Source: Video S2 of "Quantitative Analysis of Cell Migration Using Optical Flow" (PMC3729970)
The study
The authors film cranial neural crest cells in living zebrafish embryos and use optical flow, an image-processing method that estimates motion between consecutive frames, to measure movement of the whole cell population with and without ethanol exposure during early development.

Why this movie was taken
It is the example for 100 mM ethanol, one of three conditions (untreated control, 100 mM, 200 mM). The embryo carries sox10:EGFP, so neural crest cells are green. Ethanol exposure began at 4 hours post-fertilization and continued during imaging, with the embryo mounted in agarose. Single panel, dorso-frontal view: dorsal/posterior is toward the top and anterior toward the bottom. Spinning disc confocal z-stacks (30 images, 1 µm apart) were taken every 7.5 min and deconvolved; filming ran about 6 h, from the 6–8 somite to the 20–22 somite stage. The file has 48 frames. No clock, scale bar or structure labels are visible in the frames supplied.

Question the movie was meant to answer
How do the sox10:EGFP-positive cells on the two sides of the head move and become arranged over this period in an embryo exposed to 100 mM ethanol?

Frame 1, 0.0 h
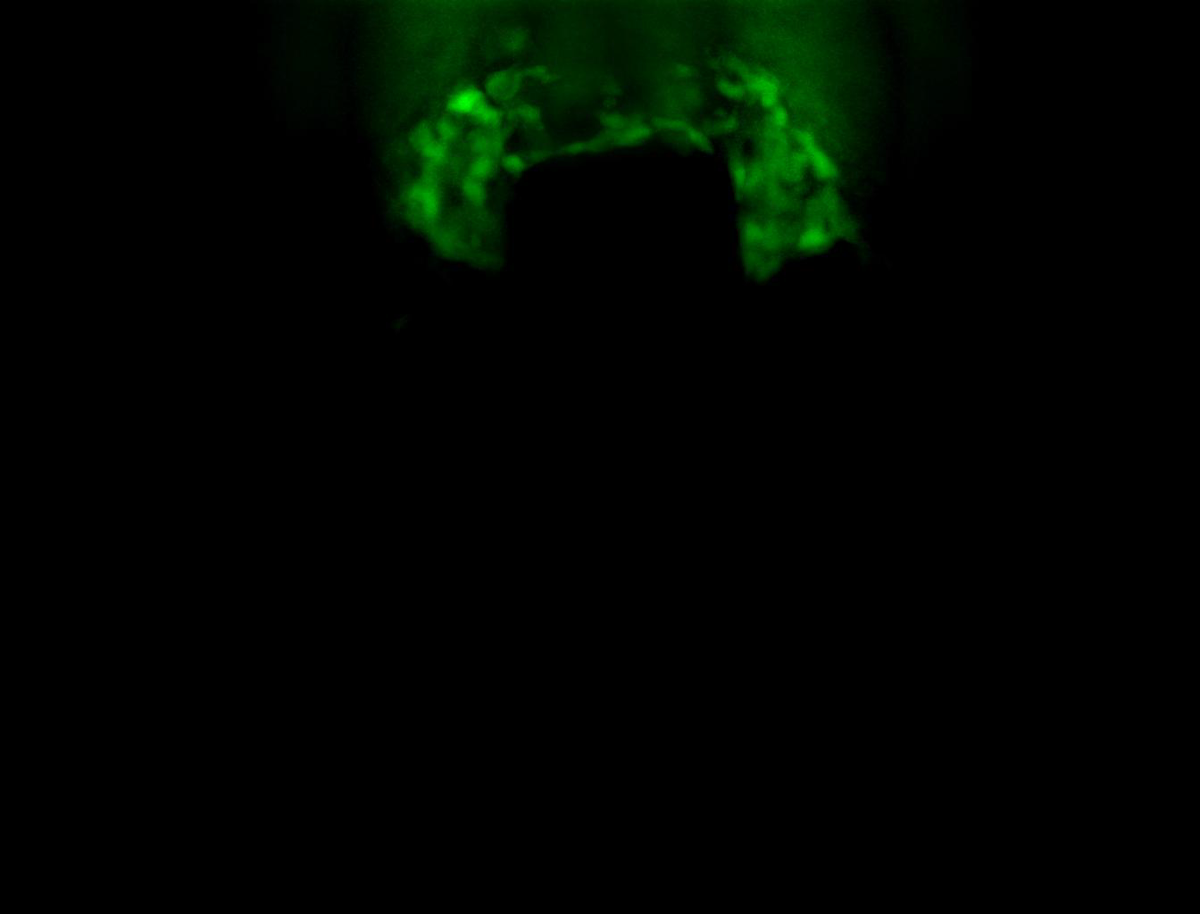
Cranial neural crest cells arise at the edges of the neural plate, undergo an epithelial-to-mesenchymal transition, and crawl out over the brain and around the eyes toward the face and pharyngeal arches, where they later build skeleton, pigment cells and peripheral neurons and glia. Work in other embryos and species shows that they steer collectively: contact inhibition turns colliding cells away from each other, mutual attraction keeps the group together, and cues such as Cxcl12 and PDGF help guide it. The sox10 promoter drives EGFP in these cells, so the surrounding brain, eye tissue and epidermis stay dark. The experiment asks whether 100 mM ethanol, present since gastrulation was approaching, alters this paired movement; that needs comparison with the untreated embryo.

At the start, near the 6–8 somite stage, the crest has already formed two dense, roughly matched populations flanking the head midline. Cells are closely packed with small gaps, and a few thin extensions at the edges suggest motile mesenchyme. A strand of elongated cells links the two sides across the dorsal midline, probably over the brain. The anterior head holds almost no labelled cells, so most of the territory ahead is still unoccupied. One frame cannot show direction or speed.

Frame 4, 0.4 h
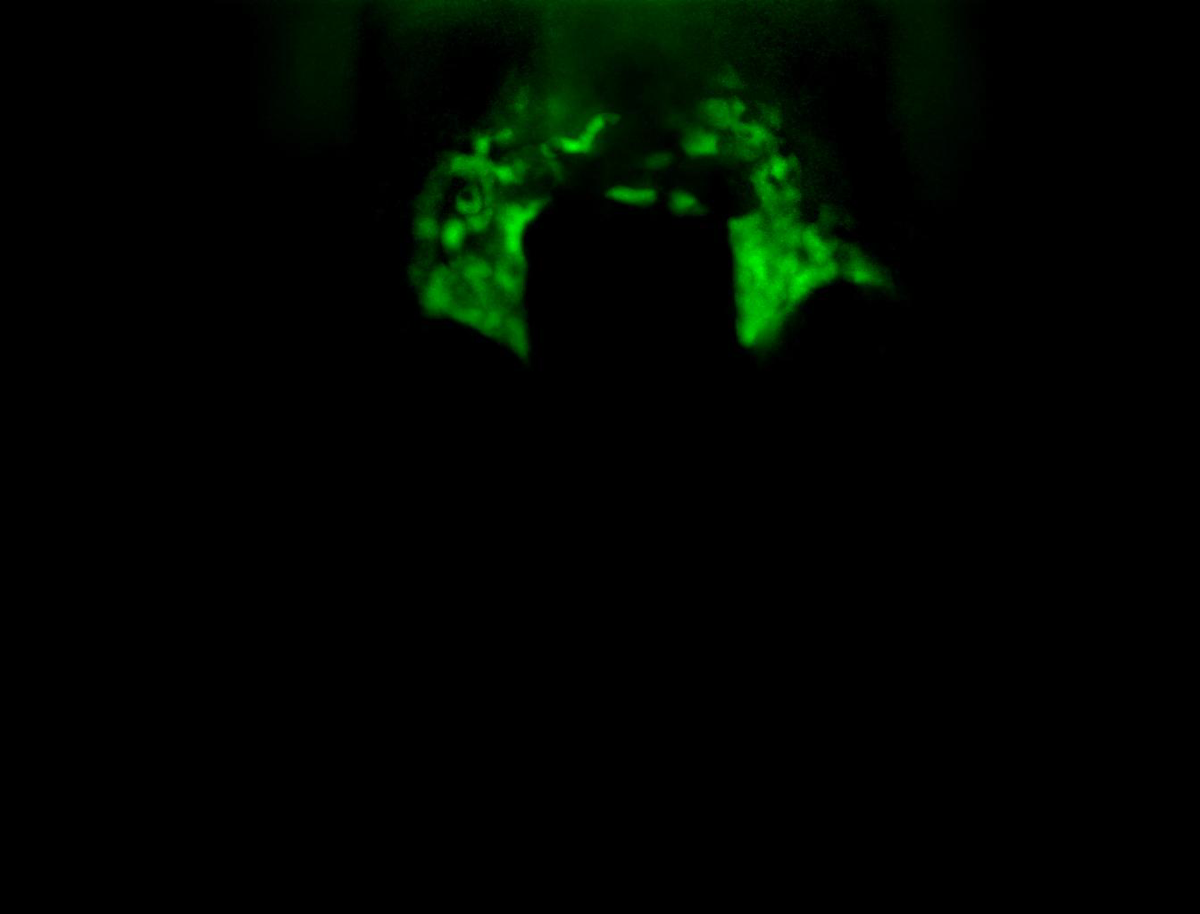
Both crest populations are advancing toward the face, and their leading margins are reshaping into streams. Their anterior fronts move steadily forward, but the dorsal strand shifts the same way by a similar distance, so much of this probably reflects growth or drift of the whole head. Changes in shape are better evidence for migration. Each mass tapers to a point along its straight medial border, probably against the brain, and one tip outruns the shared shift. On that tip's opposite side, a lateral arm also extends outward, leaving a concave notch, probably where crest is dividing around the eye; the other side shows no comparable lasting arm, an asymmetry that slight head tilt could exaggerate.

The midline strand thins into separate elongated cells, as expected of loosely attached mesenchyme exchanging contacts, although cells leaving the imaged depth could also create gaps. Cells behind the fronts are spreading apart while the leading masses stay cohesive. Ethanol evidently permits movement; its effect cannot be judged here.

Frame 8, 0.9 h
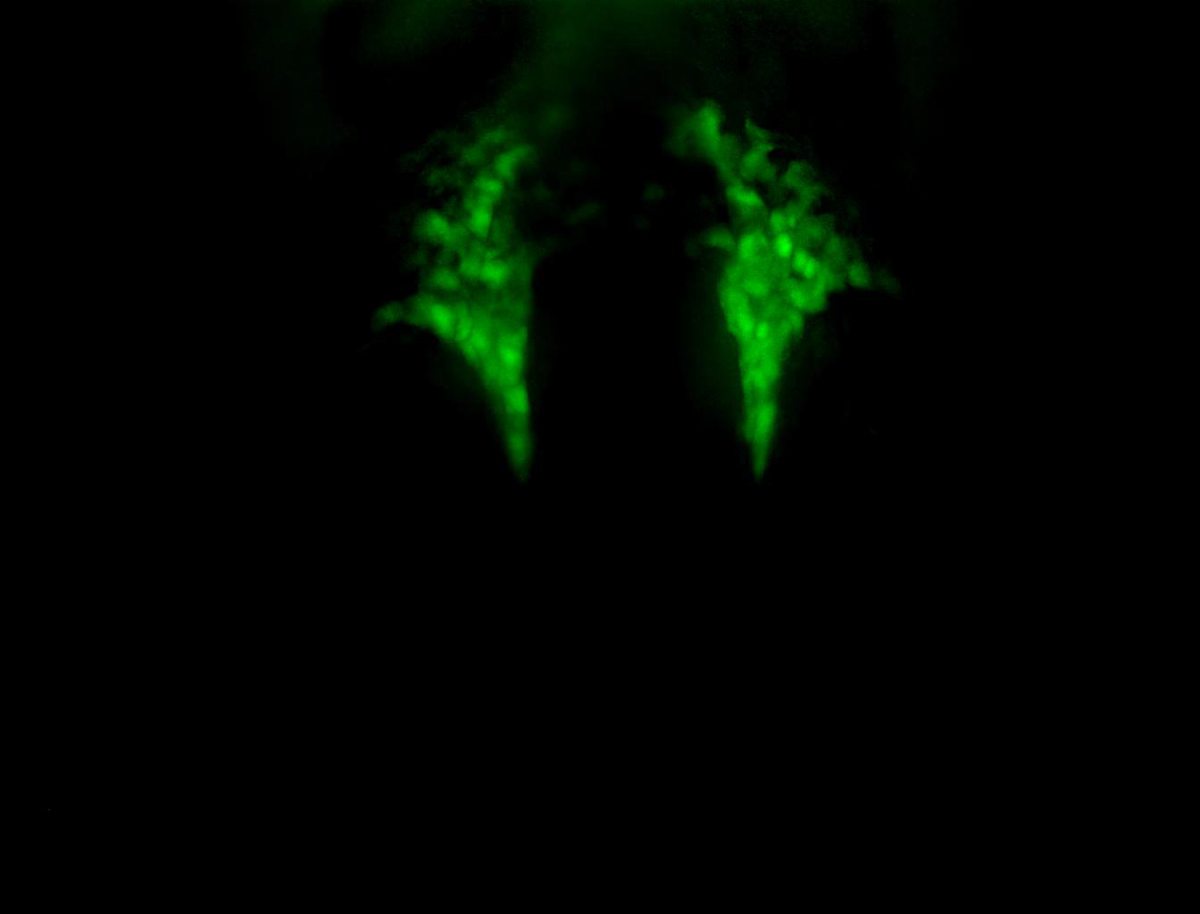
Both crest populations are extending narrow streams into the unlabelled anterior head, and this is now clearly migration rather than drift: the tips advance steadily by similar distances while the rear of each population and the established lateral arm stay nearly in place. Each blunt wedge has become a long spike with a straight medial border and a slanting outer edge, probably because cells are funnelled between brain and developing eye. Cells remain packed along the spikes, as expected if contact and mutual attraction hold a collective together. One tip briefly splits into two prongs that close again, so leading cells probably vary in pace without leaving the group.

A lateral arm now also projects from the other population, so the earlier asymmetry was at least partly a delay. The midline strand has nearly gone; one elongated cell appears to join the neighbouring population, while faint remnants suggest others lie outside the imaged depth. At 100 mM ethanol, paired directional migration proceeds, though any slowing requires the control.

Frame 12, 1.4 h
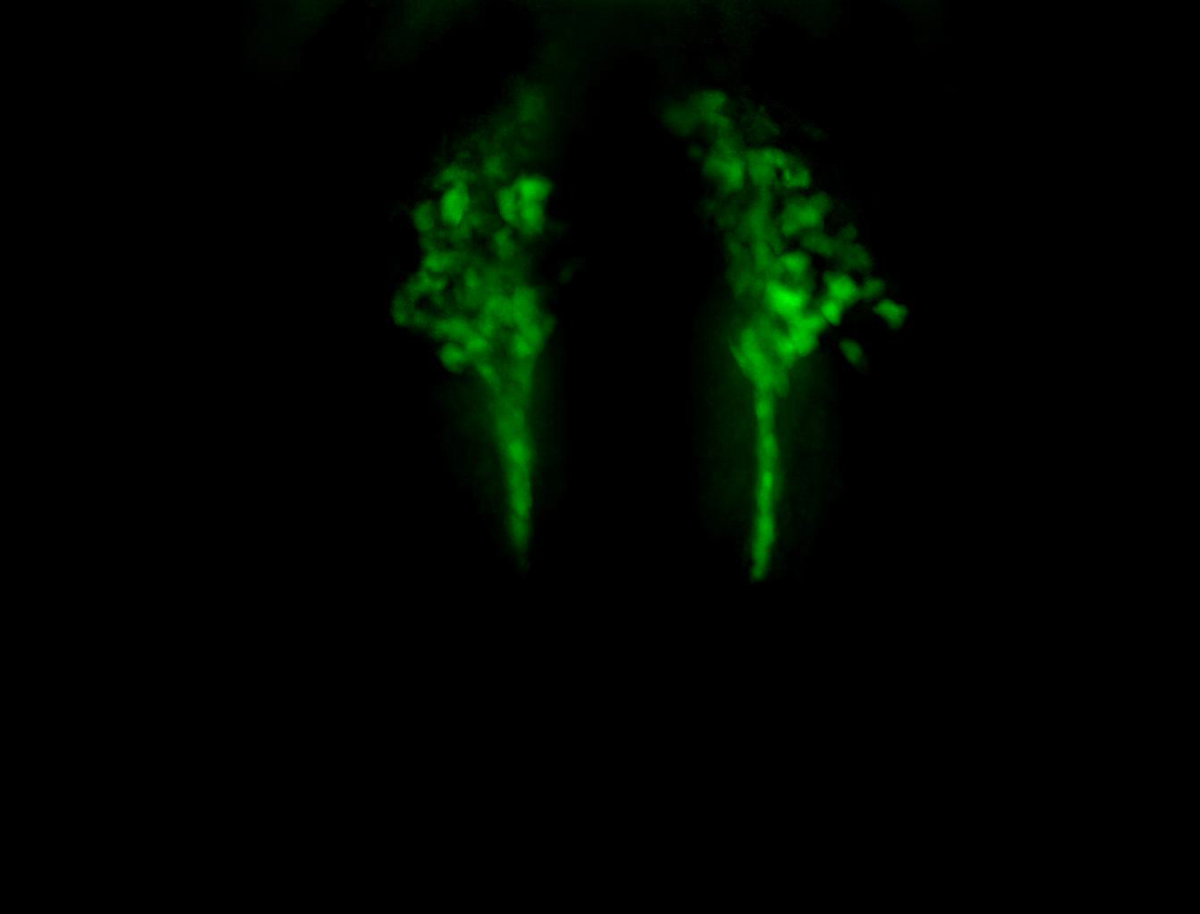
Both crest streams keep advancing at a fairly steady pace, but they lengthen mainly by thinning, because their tips outrun the bulk of each population. On one side the spike has become a cord only about one or two cells wide, joined abruptly to a blunt mass; the other stream still tapers gradually and lags slightly. The tip cells probably follow a narrow path between brain and eye, while fewer cells enter behind them or those already inside stretch and line up. The cord stays continuous, consistent with followers keeping contact with leaders.

Behind the streams, the masses loosen into rounded, separately visible cells. On the cord side, a few cells move beyond the outer border almost individually, as contact inhibition would favour. On the other side, the lateral arm has broken up or withdrawn into a rounded margin, which weakens my reading of it as a lasting branch around the eye. The remaining midline cells have faded from view; whether they joined a population or left the imaged depth is unclear.

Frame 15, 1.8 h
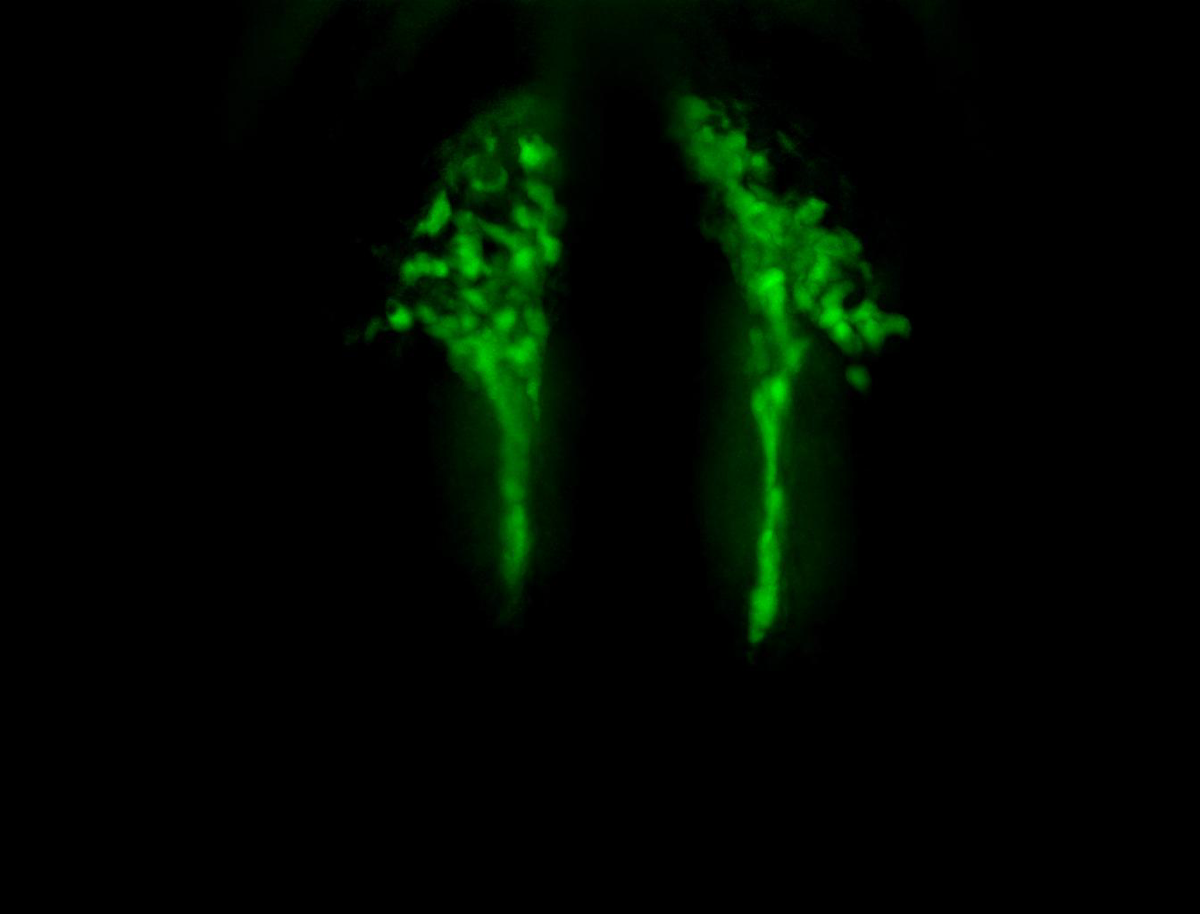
The crest on the cord side is now separating into two groups on different routes: one follows the narrow anterior path, while the other spreads outward as a wing, probably behind or around the eye. Cells at the cord's base have pulled forward from the main mass, leaving thin strands and gaps between them. The tip has advanced about twice as far as this base, so the cord is still stretching; its thickened front suggests several leaders grouped together. Continuous contact from base to tip fits followers trailing leaders, though it cannot show whether they are pulled or crawl themselves.

The wing's cells have closed up behind most of the earlier outliers, so those were probably forerunners of a group rather than solitary dispersers; one cell remains detached. The opposite stream also advances, but less far, so its lag has grown. Its population opens into a looser mesh, and a few cells again extend laterally, so that side's outward movement had not ended. Whether ethanol causes this asymmetry cannot be told from one embryo.

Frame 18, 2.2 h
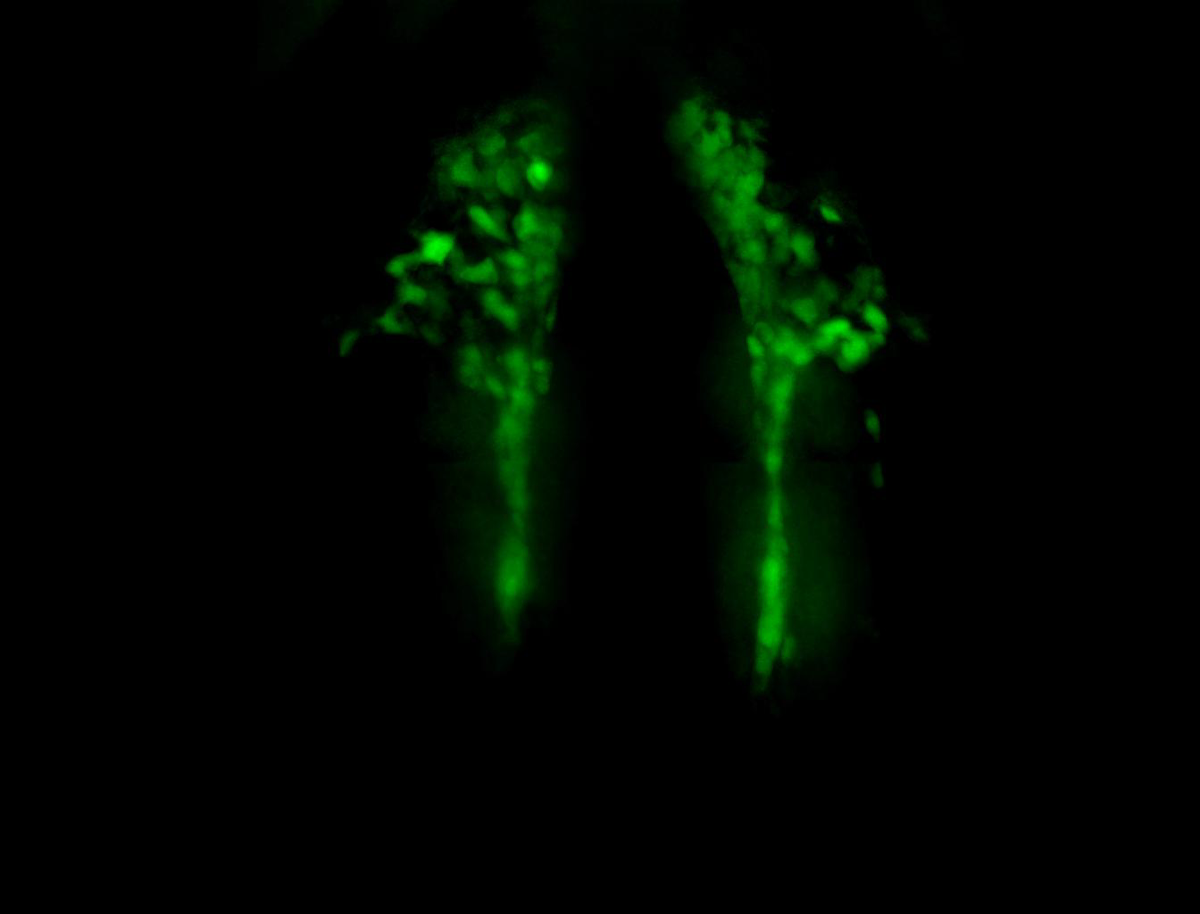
Both crest populations are still feeding an anterior stream while releasing cells along an outer route, so the division of paths is now bilateral. On the cord side, the gaps at the cord's base have closed as cells there realign into continuity with the main mass. This suggests that followers still enter, so the earlier separation looks temporary. The opposite stream loses its broad funnel: its base narrows and its mass opens behind it, making it resemble the cord. Both tips keep advancing, and the lag persists.

At the outer margins, cells first reach outward in long projections, then appear as detached or faintly connected elongated cells. Beyond the wing, the lone forerunner stretches forward, leaves the group and moves well ahead of it, probably skirting the eye's outer side. It now looks like two bodies in line, but a dark stitching band crosses the image exactly between them, so one long cell cannot be told from two. Loose contacts and contact inhibition would favour such departures, while confinement probably keeps the medial streams compact. Ethanol at 100 mM has not abolished either behaviour.

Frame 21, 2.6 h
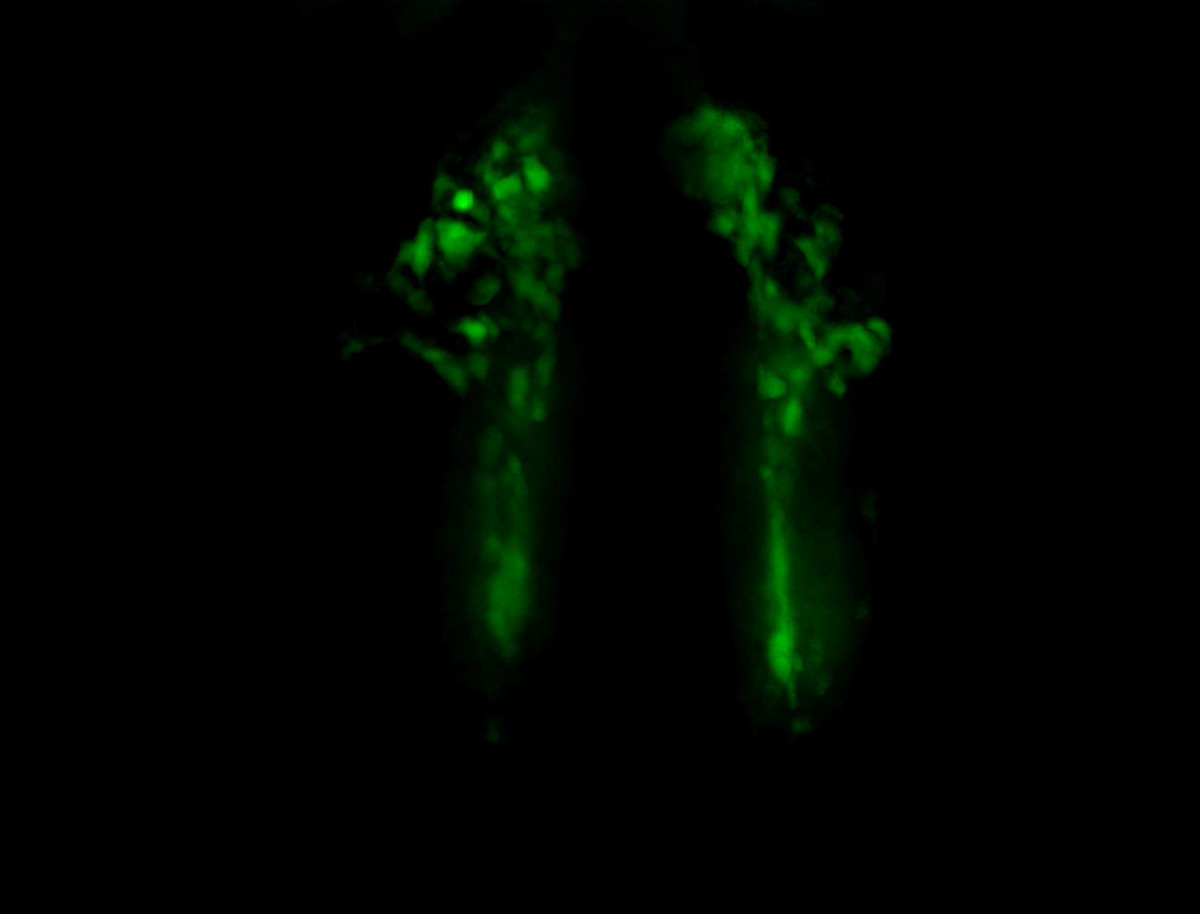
The anterior streams are loosening from cohesive cords into trains of separate cells. At both bases, packed cells resolve into individual elongated ones aligned with the path and separated by gaps, so followers are probably strung out behind a front that has already moved on. The lagging stream has broadened and become patchy, so its resemblance to the cord was brief. Cells moving deeper could exaggerate the gaps.

The main fronts advance only modestly, but a faint, separate labelled cell now lies just ahead of each; leaders have probably let go of the group, as contact inhibition would favour. Beyond the wing, the forerunner shows as one continuous arc, which favours a single long cell or two in close contact. It then dims into faint bodies while others appear farther anterior, probably passing deeper around the eye.

Behind, the lagging side's mass opens further and sends a chain of elongated cells outward, while the wing stays a compact cluster. At 100 mM ethanol, both routes remain in use; whether this looseness is ethanol-related needs the control.

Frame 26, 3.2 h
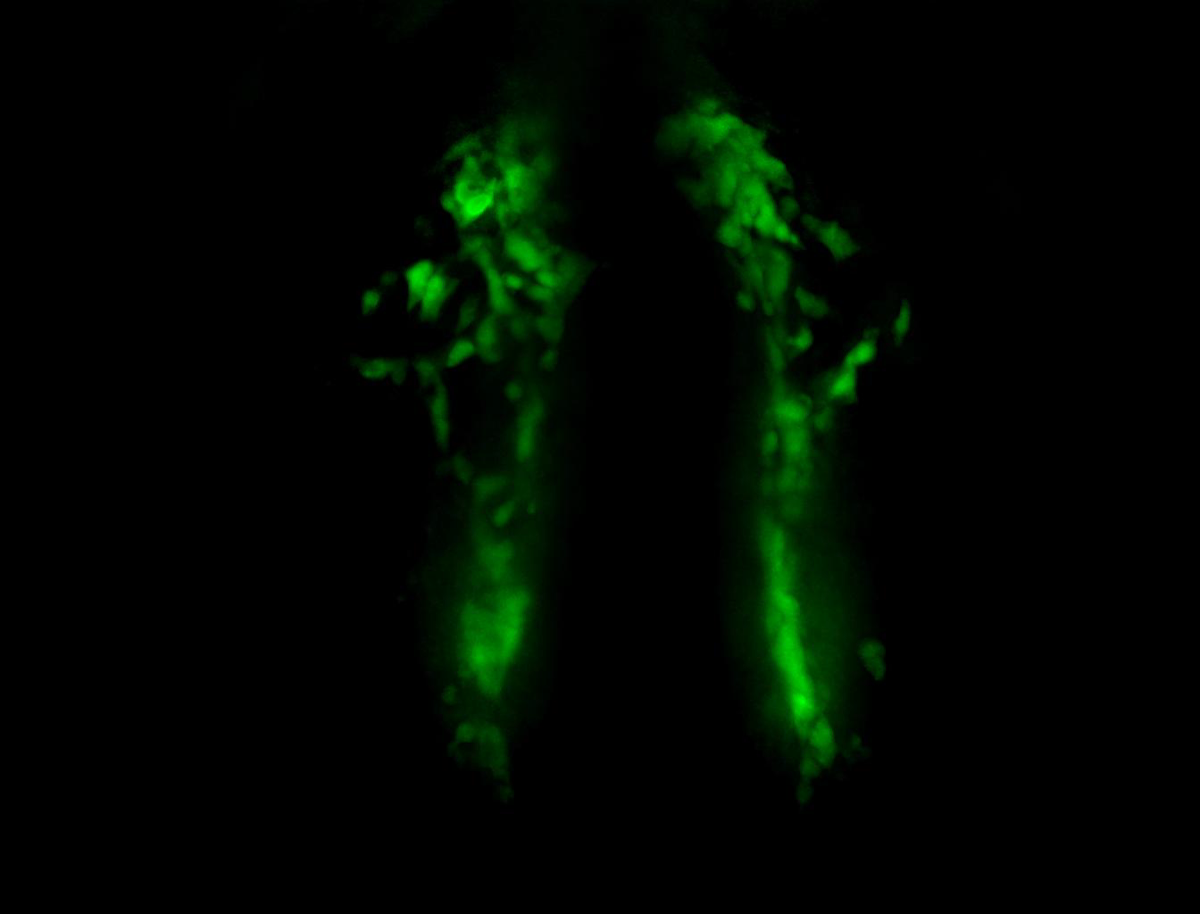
The crest is reorganizing from a continuous mass with a trailing stream into an anterior group and a posterior group on each side. Cells at the cord's base have moved forward and thickened the stream, leaving only a narrow neck to the mass behind; a sparse gap opens at the same level on the lagging side. The posterior cells probably include those bound for other pharyngeal arches.

Small clusters now reach ahead of both dense fronts, so the detached leaders look more like vanguards than escapees. These foremost cells have advanced about equally far, although the lagging side's dense front remains behind. The wing has broken into a short chain plus a separate elongated cell, while another cell is visible much farther forward, probably along the outer eye.

On the lagging side, elongated outer cells line up toward the stream and may be joining it. Behind them, a pointed projection has grown and persists toward the midline, possibly into a brain furrow; the other side has no match. Ethanol's contribution remains undetermined.

